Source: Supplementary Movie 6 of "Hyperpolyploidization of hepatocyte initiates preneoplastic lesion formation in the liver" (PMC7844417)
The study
The authors inject young mice (standard strain: male ICR) with the liver carcinogen diethylnitrosamine (DEN) and study hepatocyte ploidy, division and the earliest steps of tumour formation in different zones of the liver lobule.

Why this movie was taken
It belongs to culture experiments comparing hepatocytes from two lobule zones. Here the cells come from the centrilobular (CL) region, around the central vein, enriched by digitonin-collagenase perfusion about 1 month after DEN; a companion movie shows cells from the perilobular (portal) region. For this assay cells were grown on collagen-coated plates for up to 21 days. Single panel, grey-scale, apparently phase contrast (the method given for time-lapse), with no fluorescent marker. A black arrow in the first frame points to one cell; its meaning is not explained. The printed clock runs from 00:00 to 008:22:30, most likely days:hours:minutes (about 214.5 h, roughly 30 min per distinct frame). No scale bar is given.

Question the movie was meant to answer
How do CL hepatocytes from DEN-treated liver behave over days in culture?

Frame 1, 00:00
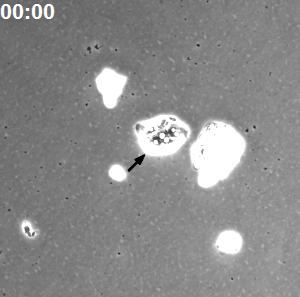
These are hepatocytes isolated from around the central vein, where cells in intact liver express the most CYP2E1, the enzyme that converts DEN into a DNA-alkylating agent. Adult hepatocytes are normally quiescent, and many are polyploid, with one or two nuclei. About a month after DEN, surviving centrilobular cells may carry mutations or lasting damage. Isolation has also stripped them of their neighbours, bile canaliculi and blood-borne zonal signals, leaving integrin attachment to collagen as their main anchor. The movie tests what such cells do over days: spread, migrate, divide, become more polyploid, or die.

At the start the culture is very sparse and little spread. Most cells or clumps are still thick and compact enough to appear saturated in phase contrast, so their nuclei cannot be counted and living cells cannot be told from dead ones. The arrowed cell is the most informative: it has an angular outline and a thinner, granular centre, suggesting it has attached and begun to flatten. The round, refractile bodies inside are probably lipid droplets or vacuoles rather than nuclei. Its large, lobed neighbour may be several hepatocytes stuck together, while the smallest round body could be a non-parenchymal cell or a dying one. No cell shows a recognisable mitotic figure.

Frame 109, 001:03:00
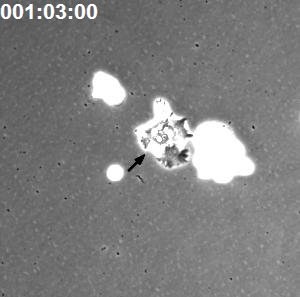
Over the first 27 hours, the arrowed hepatocyte goes from merely attached to actively spreading. Early on it mostly probes with one corner, where a thin dark edge appears by 4.5 hours and then persists only as a small tip. After 18 hours it speeds up, opening thin, jagged areas along the side facing the large clump and then on its lower flank. Probably actin-driven lamellae are gaining integrin grip on collagen, as hepatocytes do when they flatten and lose polarity in culture. The rounded lobe now on its far side could be a bleb or a small adherent cell. The central refractile bodies persist throughout, which fits droplets or vacuoles.

The large clump reshapes, touching this cell, separating, then touching it again, so any junction is not yet stable. The other compact cells change shape without spreading, suggesting they are alive but weakly anchored. The two outlying bodies never attached: both have gone by 1.5 hours, and a similar round body lies at the field's edge at 1 hour, probably one of them drifting away. No division is recognisable.

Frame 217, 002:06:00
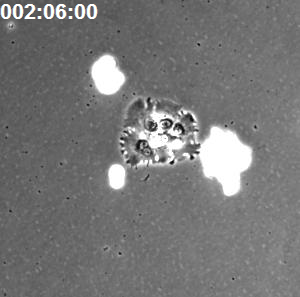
The arrowed hepatocyte, or small group of hepatocytes, changes from local probing to spreading on nearly all sides. The projecting lobe is gone by 31.5 hours, so it was probably a bleb or protrusion taken back in. From about 41 hours one half opens a smooth, scalloped fan around the first clearly visible nucleus. The other half does the opposite, drawing up by 43 hours into a thick, straight bar in line with the large clump, then respreading by 45. By 49 hours the centre has thickened again while the edges stay anchored, before the widest, flattest spread at 54 hours. This probably reflects actin protrusion competing with myosin contraction as adhesions to collagen mature, with the bridge to the clump carrying part of the tension.

Flattening now reveals about four or five round bodies with dark interiors, probably nuclei with nucleoli. Two halves behaving independently suggest two or more cells, perhaps binucleate, so my earlier single-cell reading is uncertain. A multinucleate cell remains possible, and no mitosis is recognisable.

The neighbouring clump keeps reshaping, bridged to the spreading cells for much of this time but only touching at a tip by 54 hours. The small round cell repeatedly elongates and rounds without flattening.

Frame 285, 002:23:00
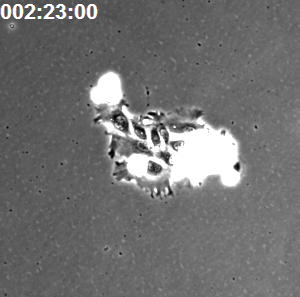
The arrowed structure now behaves as a group of cells, and the two colonies are joining. By 57 hours bright borders separate its nuclei, which makes one multinucleate cell unlikely. The group contracts sharply by 60 hours, pulling in its far margin, then respreads, and from about 62 hours its contact with the large clump broadens and lasts. Probably cadherin adhesion is stabilising the contact, though no junction is resolved.

Individual cells are also becoming motile. By 68 hours one has sent a long, fan-tipped process outward; between 68.5 and 69 hours it snaps back, leaving a thin trace, as expected when adhesions fail under tension. An edge cell then fans out and reaches the upper compact clump by 71. Elongated cells and shifting borders fit hepatocytes losing their cuboidal polarity in culture.

About eight nuclei are now visible, up from four or five. At least one comes from the large clump, where a nucleated cell flattens out at 64.5–65 hours, so flattening explains part of the gain; no mitotic figure is seen. The small round cell does not move to the colony: from 69 hours the colony's margin spreads around it, and by 71 it forms the thick body at the edge.

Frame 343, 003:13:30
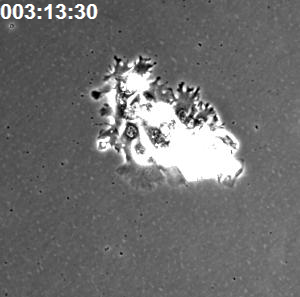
The last compact clump now spreads and joins the colony, so it was alive and only late to anchor. After contact with the colony's edge cells, it puts out a thin, smooth lamella by 74.5 hours and is ringed by short ruffles by 77–79. From 79 hours a long, fan-tipped process extends from its base, led by a nucleated cell that may be the colony's edge cell rather than one from the clump. At 79.5–80 hours the cells linking the clump to the colony are stretched into a taut, concave column, which relaxes by 81. At 83 the clump is still pulled in two directions. By 85.5 hours the process has shortened and the cells sit against the colony, so cell-cell adhesion and actomyosin contraction are probably drawing the group together.

The colony's margins are out of step: its upper edge has drawn into spikes, suggesting retraction around fixed adhesions, while its lower edge extends a broad, thin sheet. Fewer nuclei are visible, probably because cells are thickening or overlapping.

A lens-shaped, haloed body with a dark, barred centre appears in the cleft at the lower edge at 80.5–81 hours. It lies where thin lamella opens within the next half hour, so a folded margin is more likely than a dividing cell; no daughter pair appears.

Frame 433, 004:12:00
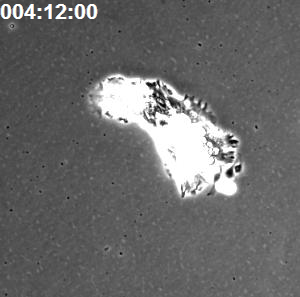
The colony shifts from spreading to contracting as one tissue, in abrupt steps. At 89 hours the cells are still flat enough to show several nuclei, and the broad lower lamella is wide. Most of that lamella collapses between 90 and 90.5 hours, partly re-extends by 97, dwindles by 104 and is gone by 108, while the spiky upper margin draws in.

From 97 to 104 hours, cells between the two thick masses become elongated and aligned, as if stretched between them. Between 107 and 107.5 hours the flank there pulls into a smooth, concave arc. Such an arc suggests actomyosin tension carried across joined cells between anchored ends, with cell-cell cohesion now outweighing grip on collagen; the half-hour collapses fit adhesions failing under that tension. Death could also shrink the colony, but continued remodelling of its margins argues against wholesale death.

A smooth, rounded body emerges at the lower edge at 97 hours. Its persistence for over ten hours makes ordinary mitosis unlikely; a detaching, dying or simply compact cell is more plausible. Beside it, a thin spindle with a dark body has been present since about 90 hours and a second dark body since 93; these may be small flat cells, possibly non-parenchymal. Thickening hides most nuclei, so cell number cannot be judged.

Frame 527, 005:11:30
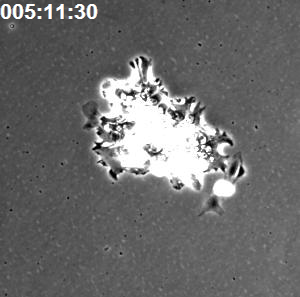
The colony reverses its contraction and spreads again, so its cells are still alive and the dominance of cohesion over collagen grip was temporary. The release starts at the concave flank: thin lamellae creep out by 112 hours, become separate fans by 116 and flatten broadly by 120. Those fans then narrow into spikes by 127.5, while the cell bodies behind them move outward and fill in the arc. This suggests Rac-driven protrusion makes new adhesions and myosin then pulls the cells toward them. The upper end extends its own fan-tipped process from about 117 hours and keeps it, turning the elongated colony into a broader, ragged one.

Flattened areas again show clusters of ringed bodies, some paired; they could be nuclei of binucleate hepatocytes or close neighbours, or droplets. No division is recognisable.

The rounded body has now persisted about 34 hours, effectively excluding ordinary mitosis. On one side a process, forked by 114 hours, becomes a thin, star-shaped structure by 118, possibly a migrating cell or the round body's own foothold. On its other side the two dark, slender cells keep their place, so three or four separate small cells may share this corner.

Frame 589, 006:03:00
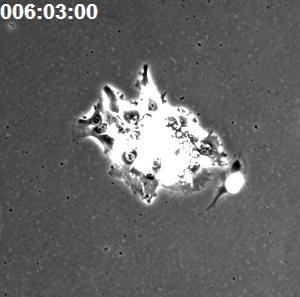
The colony keeps roughly its regained area, but one extension is torn from it. An outer cell's fan lengthens from 137 hours, and by 141 its tip hangs on a thin, curved stalk. Half an hour later the tip is separate, trailing a thread; by 142 it has rounded into a smooth body, and by 144 it has gone from view. The tip held while the stalk failed, so adhesion locally outlasted the link to the cell. The piece is probably cytoplasm, since a granular cell body stays at the base, but a small cell is possible. Nucleated cells re-extend there by 147.

The lower margin opens thin sheets in turn, while the opposite, spiky flank pulls in and smooths, so protrusion and myosin contraction probably alternate with no shared leading edge.

Flattening reveals several large nuclei with prominent nucleoli, including two side by side at 137–139 hours, possibly a binucleate hepatocyte. A smooth, round body also slides along the lower margin from 136 to 140.5 hours before merging into the thick mass. In this study's movie of a dividing hepatocyte, rounding, furrowing and respreading take about an hour, so over four hours without daughters argues against ordinary mitosis.

The persistent round body stays with the star-shaped structure, which narrows into a tapered process, so they are probably attached, or one cell.

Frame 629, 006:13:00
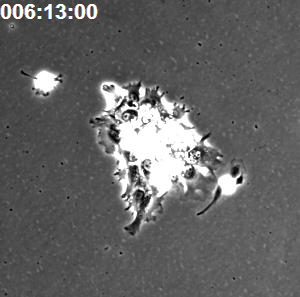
A whole cell breaks free from the colony's outer flank, close to where an extension tore off earlier. Its thin fan opens at 149 hours and becomes a long process by 150. A thick cell body fills the process by 152, still joined to the colony; at 152.5 a compact body stands alone at the process tip. That order fits crawling: protrusion, grip on collagen, then myosin-driven pulling until cell-cell contacts give way, all within half an hour at the end. The continuous approach makes a cell entering from elsewhere unlikely. The free cell is about twice the size of the earlier torn-off piece. It stays rounded but shifts position and puts out thin processes on opposite sides, so it is alive; no daughter pair suggests division.

Beside it, a neighbouring process thickens into a smooth bulge at 151–152 hours and flattens again by 153 without dividing. Neighbours spread a ruffling sheet into the vacated flank. The lower end steadily extends a fan-tipped process, while the upper spike shortens into a ragged edge.

The persistent round body, with its tapered process, now resembles this free cell, making a living, weakly spread cell more likely than the dying one I considered earlier.

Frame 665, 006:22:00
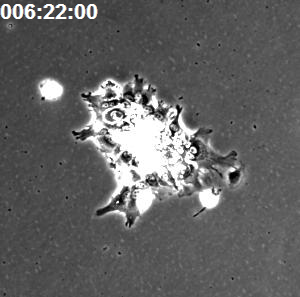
The colony is re-gripping collagen through separate, fan-tipped processes as its flanks between them pull inward, turning it star-shaped. At the lower end, one process becomes two by about 161 hours, and the outer one lengthens into a taper by 164. The concave margins suggest myosin tension between anchored tips.

Across the colony, a ruffling sheet narrows and reaches toward the persistent round cell. Late on, this cell body moves along its own tapered process while the tip stays nearly fixed, so the process is probably an anchored extension used for crawling. The dark, flat structure left behind, now beside the colony's process, is not shed by it: slender dark bodies lay there before the round cell first emerged, so one or two small flat cells, possibly non-parenchymal, are more likely.

The free cell repeatedly extends and withdraws processes, edges toward the colony and rounds by 166 hours, without yet rejoining. Part of the thick core resolves into crowded refractile bodies, possibly droplets or vacuoles exposed by flattening, although cell injury is possible. A thick body beside the lower processes has stayed compact since about 162.5 hours. That is longer than the hour or so a hepatocyte takes to round and divide in this study's own division movie, and no daughter pair is visible.

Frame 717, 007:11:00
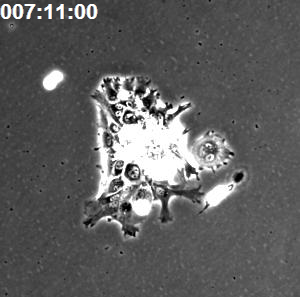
A second cell leaves the colony, and the release can be followed. Its broad lamella is still attached to the outer flank at 172.5 hours; by 173 its ringed bodies have moved out into that lamella, and by 175 the cell stands apart with a ragged margin. It then draws into a disc edged with short spikes by 179, probably retraction fibres left on its adhesions as actomyosin contracts. Three or four ringed bodies with dark centres travel with it. They look like nuclei with nucleoli, so this may be a multinucleate hepatocyte, as failed cytokinesis or fusion could produce, though droplets, vacuoles or overlapping cells remain possible.

The first free cell is two-lobed at 179 hours. It has elongated and rounded up again several times since 172, so a shape change is more likely than cytokinesis; no chromosomes are visible and no daughters have separated.

The colony's opposite flank pulls taut along elongated cells, while its lower sheet narrows into anchored processes. Another smooth, round body has stood there since 174 hours, too long for ordinary mitosis. The persistent round cell elongates and touches the small dark flat cell again, which suggests contact, perhaps through a thin process.

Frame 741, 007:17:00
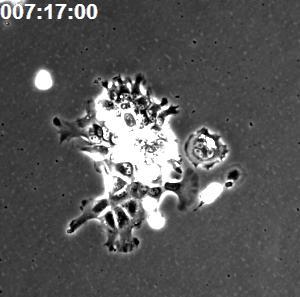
The colony's taut flank gives way to outward spreading, so its cells exchange shared tension for local grip on collagen. Small processes break the straight edge by 182 hours, fans open by 184, and one becomes a long, two-pronged process by 185. Probably, local Rac-driven protrusion follows weakening of the contractile edge. On the side facing the free cells, narrow processes withdraw while a neighbouring cell spreads a very thin lamella from 182 hours, crescent-shaped by 185. At the lower end, bright borders separate elongated cells behind a shared fan.

The first free cell becomes a single compact body by 180 hours and never yields two daughters, confirming that its two lobes were a shape change. The detached disc keeps three or four ringed bodies within one outline, without visible borders, strengthening the multinucleate reading; part of it thickens from 183 hours.

The round body at the lower margin, compact for about eleven hours by now, puts out a short process by 183 and bulges clear of its neighbours at 185. Extrusion or blebbing is possible; so long a rounding, with no daughters, makes ordinary mitosis unlikely.

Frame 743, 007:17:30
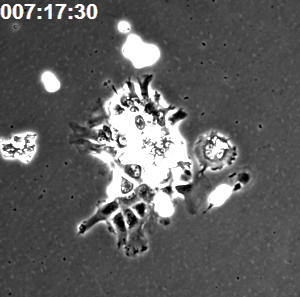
Detached cells or cell aggregates have probably drifted in from elsewhere in the dish. A large lobed body with a small companion lies beyond the colony's upper end, and a ragged, refractile clump lies beyond the spreading flank. Neither was there half an hour earlier, and nothing crawled or budded toward those places, so growth or division cannot explain them. The attached cells and the substrate marks shift together, suggesting that the plate was handled, perhaps for a medium change, which would also resuspend loose cells. Whether the arrivals are alive will show in whether they attach.

The colony itself stays anchored. The rounded body at its lower margin is drawn in against neighbouring cells, leaving a small dark foot behind; this fits a still-attached cell pulled in by contraction, and weakens my extrusion reading. The two-pronged process gives way to fainter, splayed sheets, while the crescent lamella thins. The detached disc stays put, but its centre thickens and obscures the ringed bodies, so its nuclear count remains uncertain.

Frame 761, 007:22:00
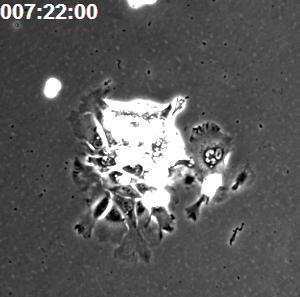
The colony's upper end builds up tension and then loses an anchor. Its separate spikes consolidate into one forked process by 187 hours, with the margin drawn up behind it. Between 188.5 and 189 hours that process vanishes and the edge snaps into a straight line between two corners. A change this fast fits adhesions failing and actomyosin recoiling. Elsewhere cells spread: thin sheets fill the gaps between processes at the lower end, and new lamellae open along the formerly taut flank.

The detached disc polarises, losing its spiky rim and fanning a ribbed lamella to one side. Its four or so ringed bodies reappear within one outline, so multinucleation remains favoured, though vacuoles are not excluded.

A dark, nucleated cell in the crescent lamella appears to move outward against the neighbouring compact cell by 188 hours; their borders then blur. That pair later extends a new fan.

The ragged clump drifts off by 187.5 hours, so it never attached. The lobed body moves to the edge of the field by 186 hours and then holds its position there, so it may have settled just outside the view.

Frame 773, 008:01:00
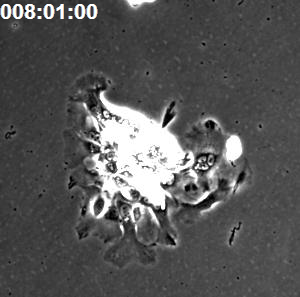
The colony loses another anchor on its upper side and shifts its load. The remaining thick corner process holds until 191 hours, collapses within about half an hour, and the margin then slackens and is pulled into a smooth oblique arc. This fits local adhesion failure followed by actomyosin recoil. A thin, tapered process then lengthens from the arc, probably a new attempt at grip, while the opposite upper corner widens its fan.

Beside the disc-shaped cell, the compact cell shortens and moves around the disc to its far side. The fan beneath it stays behind and lengthens into a curved, flat cell toward the small dark spindle cell, so that fan probably belonged to a flat cell rather than to the compact one. Rounding for mitosis or detachment is possible, but no chromosomes are visible. The disc keeps its four or so ringed bodies in one outline.

The crescent cell spreads outward, its dark spot resolving into two, perhaps nucleoli. The first free cell, alone and mostly rounded since leaving the colony, disappears between 191 and 191.5 hours. It probably detached, so leaving the group cost it its grip on collagen rather than starting a stable spread cell.

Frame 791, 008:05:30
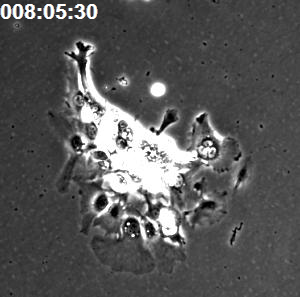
The colony is converting scattered footholds into two main ones, and its thick core is drawn out between them. At the upper corner the fan advances steadily, then narrows into a long stalk with a forked tip beside a deeper concave margin, as expected when a gripping tip bears myosin tension. At the lower end separate fans merge into one broad, smooth lamella by 195 hours, and nucleated cell bodies move up behind it, probably by Rac-driven protrusion followed by body translocation. A thick body also emerges there from about 194 hours and stays compact for over three hours, longer than ordinary mitotic rounding; no chromosomes or daughters are visible.

The compact cell beside the disc has left by 194 hours, when a similar body lies far outside the colony, so it probably detached and floated. A round body settled near the arc from 196 hours may be that cell or another.

The disc's lamella retracts to a pointed, scalloped edge. Its ringed bodies now pack brightly inside one round, dark rim, so vacuoles or droplets become as plausible as multiple nuclei.

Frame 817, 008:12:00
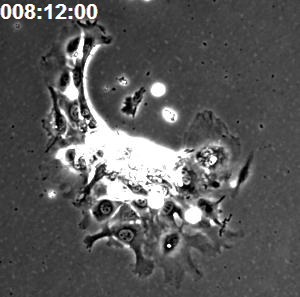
The colony strains against its own anchors, and at three places extensions break off rather than let go. On one flank a slender, fan-tipped process is cut off by 200 hours and rounds into a bright body by 202. On the concave side, the old tapered process gives way to a similar body by 203. A newer process beside it is drawn to a thread, then stands free at 204. None shows a nucleus, so they are probably torn-off cytoplasm, held by adhesions stronger than their stalks; small cells remain possible.

Meanwhile the upper tip holds and widens, and several nucleated cells advance along its stalk, turning it into a multicellular arm beside a deepening tense arc. Below, the shared lamella notches and narrows into separate processes, exposing nuclei with several nucleoli. The disc cell thickens, then opens a thin crescent lamella.

Compact bodies persist at the lower end without a recognisable chromosome plate; one bright body seems to sit within or over a neighbour and shrinks, possibly engulfed material or a vacuole.

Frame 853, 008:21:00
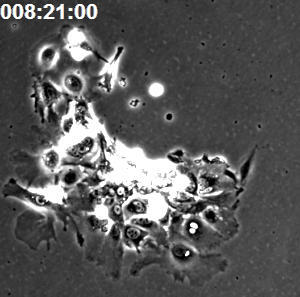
The colony is relaxing its shared tension and dispersing. The multicellular arm breaks up over a few hours: its taut stalk thins by 205.5 hours, a leading cell reaches outward by 207, and separate nucleated cells remain by 213, linked mainly by thin sheets or processes. Cell-cell adhesion is probably yielding to each cell's own grip and crawling. The thick core also opens out. Many more nuclei appear along its spreading lower flank, which flattening explains without division.

At the outer flank, a compact body becomes two neighbouring haloed cells by 208.5 hours, but a nucleated cell already lay beside it at 207, so they need not be daughters. A spindle-shaped nucleated cell then reaches outward there.

The torn-off pieces keep changing shape, then round up and shrink to small remnants by 213, supporting anucleate cytoplasm that cannot sustain itself. The disc cell rounds, loses its lamella and can no longer be distinguished from the colony. Bright inclusions persist in two flat cells, one two-lobed; these could be vacuoles or engulfed debris.

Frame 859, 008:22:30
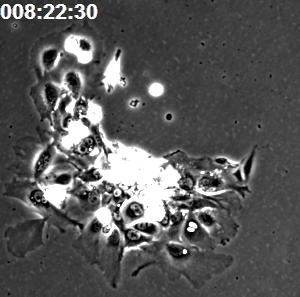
The colony ends the movie still dispersing, its cells replacing shared tension with their own footholds. Along the spreading flank, a rounded nucleated cell stretches into a spindle. In the former arm, spiky margins smooth into thin lamellae around separated nucleated cells. The process linking its leading cell to the spindle-shaped cell nearby is gone by 213.5 hours, and that cell then thickens, probably contracting after losing this link. Rac-driven protrusion probably dominates the spreading margins, while the thick core remains cohesive.

Flattening exposes another nucleus with nucleoli beside the core. Above it, two ringed nuclei lie close together without a visible border, suggesting a binucleate hepatocyte, though neighbours could overlap. The bright inclusions persist in cells that keep spreading, so they are not acutely harmful.

Over nine days, these cells survive, anchor slowly and become motile, probably dedifferentiating. More nuclei became visible, but no division was securely seen, and this movie alone cannot attribute the behaviour to DEN or zone.

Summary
Hepatocytes stripped of liver architecture must anchor through integrins, balance cell-cell cohesion against myosin tension, and probably lose their polarised state as they become motile. The arrowed structure first probes, then spreads widely by 54 hours, revealing four or five probable nuclei and, by 57 hours, borders between cells. It joins the large clump from about 62 hours, surrounds a small round cell by 71 and draws in the last compact clump by 85.5. The colony then contracts as one tissue, in abrupt steps, reaching a smooth concave arc by 107.5–108 hours (clock 004:12:00), and respreads from 112. Pieces and cells begin to leave: an extension tears off at 141–141.5 hours, a whole cell breaks free at 152–152.5, and another at 173–175. From 188.5 hours anchors fail and recoil, and at 200–204 hours more extensions tear off. A multicellular arm then breaks up, leaving separated, flat, nucleated cells around a cohesive core by 214.5 hours. The colony survives for nine days, though the first free cell and a long-rounded neighbour vanish at 191.5 and 194 hours. Covered area grows about 3.5-fold, with many more nuclei visible, although no mitosis was securely seen.

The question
Partly answered. Centrilobular cells from DEN-treated liver survive, attach slowly, gather into one colony and shift from cohesive to dispersed, motile behaviour (00:00, 004:12:00, 006:22:00, 008:22:30). The authors describe the movie as colony formation, but this colony forms at least partly by merging of separate clumps, so it is not simply the descent of one cell. The final frame shows some twenty or more nuclei, against four or five visible at 54 hours. Proliferation is plausible, but thick clumps hid the starting number and cells flattened out later. In the study's own movie of a complete division, a hepatocyte rounds, furrows and respreads in about an hour, so a division among flat cells should fill about two of these half-hourly frames. None was found, and the compact bodies here stay rounded for hours without daughters. Divisions inside the refractile core would be missed. In the companion perilobular movie, one clump keeps almost the same area over nine days without dispersing. That fits a zonal difference, but it is one field each with unequal starting numbers, and untreated cells are not shown. Ploidy, lineage and hepatocyte identity cannot be read without markers.

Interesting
First, the cell that left at 173–175 hours carried three or four ringed bodies within one outline (also 008:01:00). It may be multinucleate through failed cytokinesis or fusion, but droplets or vacuoles became equally plausible by about 197 hours; bright round droplets crowd the nucleus in the study's division movie. Low confidence. Live H2B, membrane and lipid reporters, with mixed-colour cultures to detect fusion, would decide.

Second, extensions broke off at 141–141.5 and 200–204 hours and rounded up. The first disappeared within three hours, and later ones shrank to remnants by 213. They are probably anucleate cytoplasm left where adhesion outlasted the stalk; moderate confidence. DNA and membrane dyes would test this, and myosin inhibition should reduce tearing.

Third, spreading accelerated late. Covered area changed little from 185 to 195 hours, then rose by about half by 213. The plate was apparently handled at 185.5 hours, so fresh medium could contribute after a delay, but cells had already left earlier. Elsewhere, cultured mouse hepatocytes become spindle-shaped within four days, gaining vimentin while keeping E-cadherin (PMC11096382), so dispersal need not mean E-cadherin loss. The acceleration is fairly certain, its cause is not. E-cadherin, vimentin and HNF4α imaging, with medium changes at varied times, would separate these.

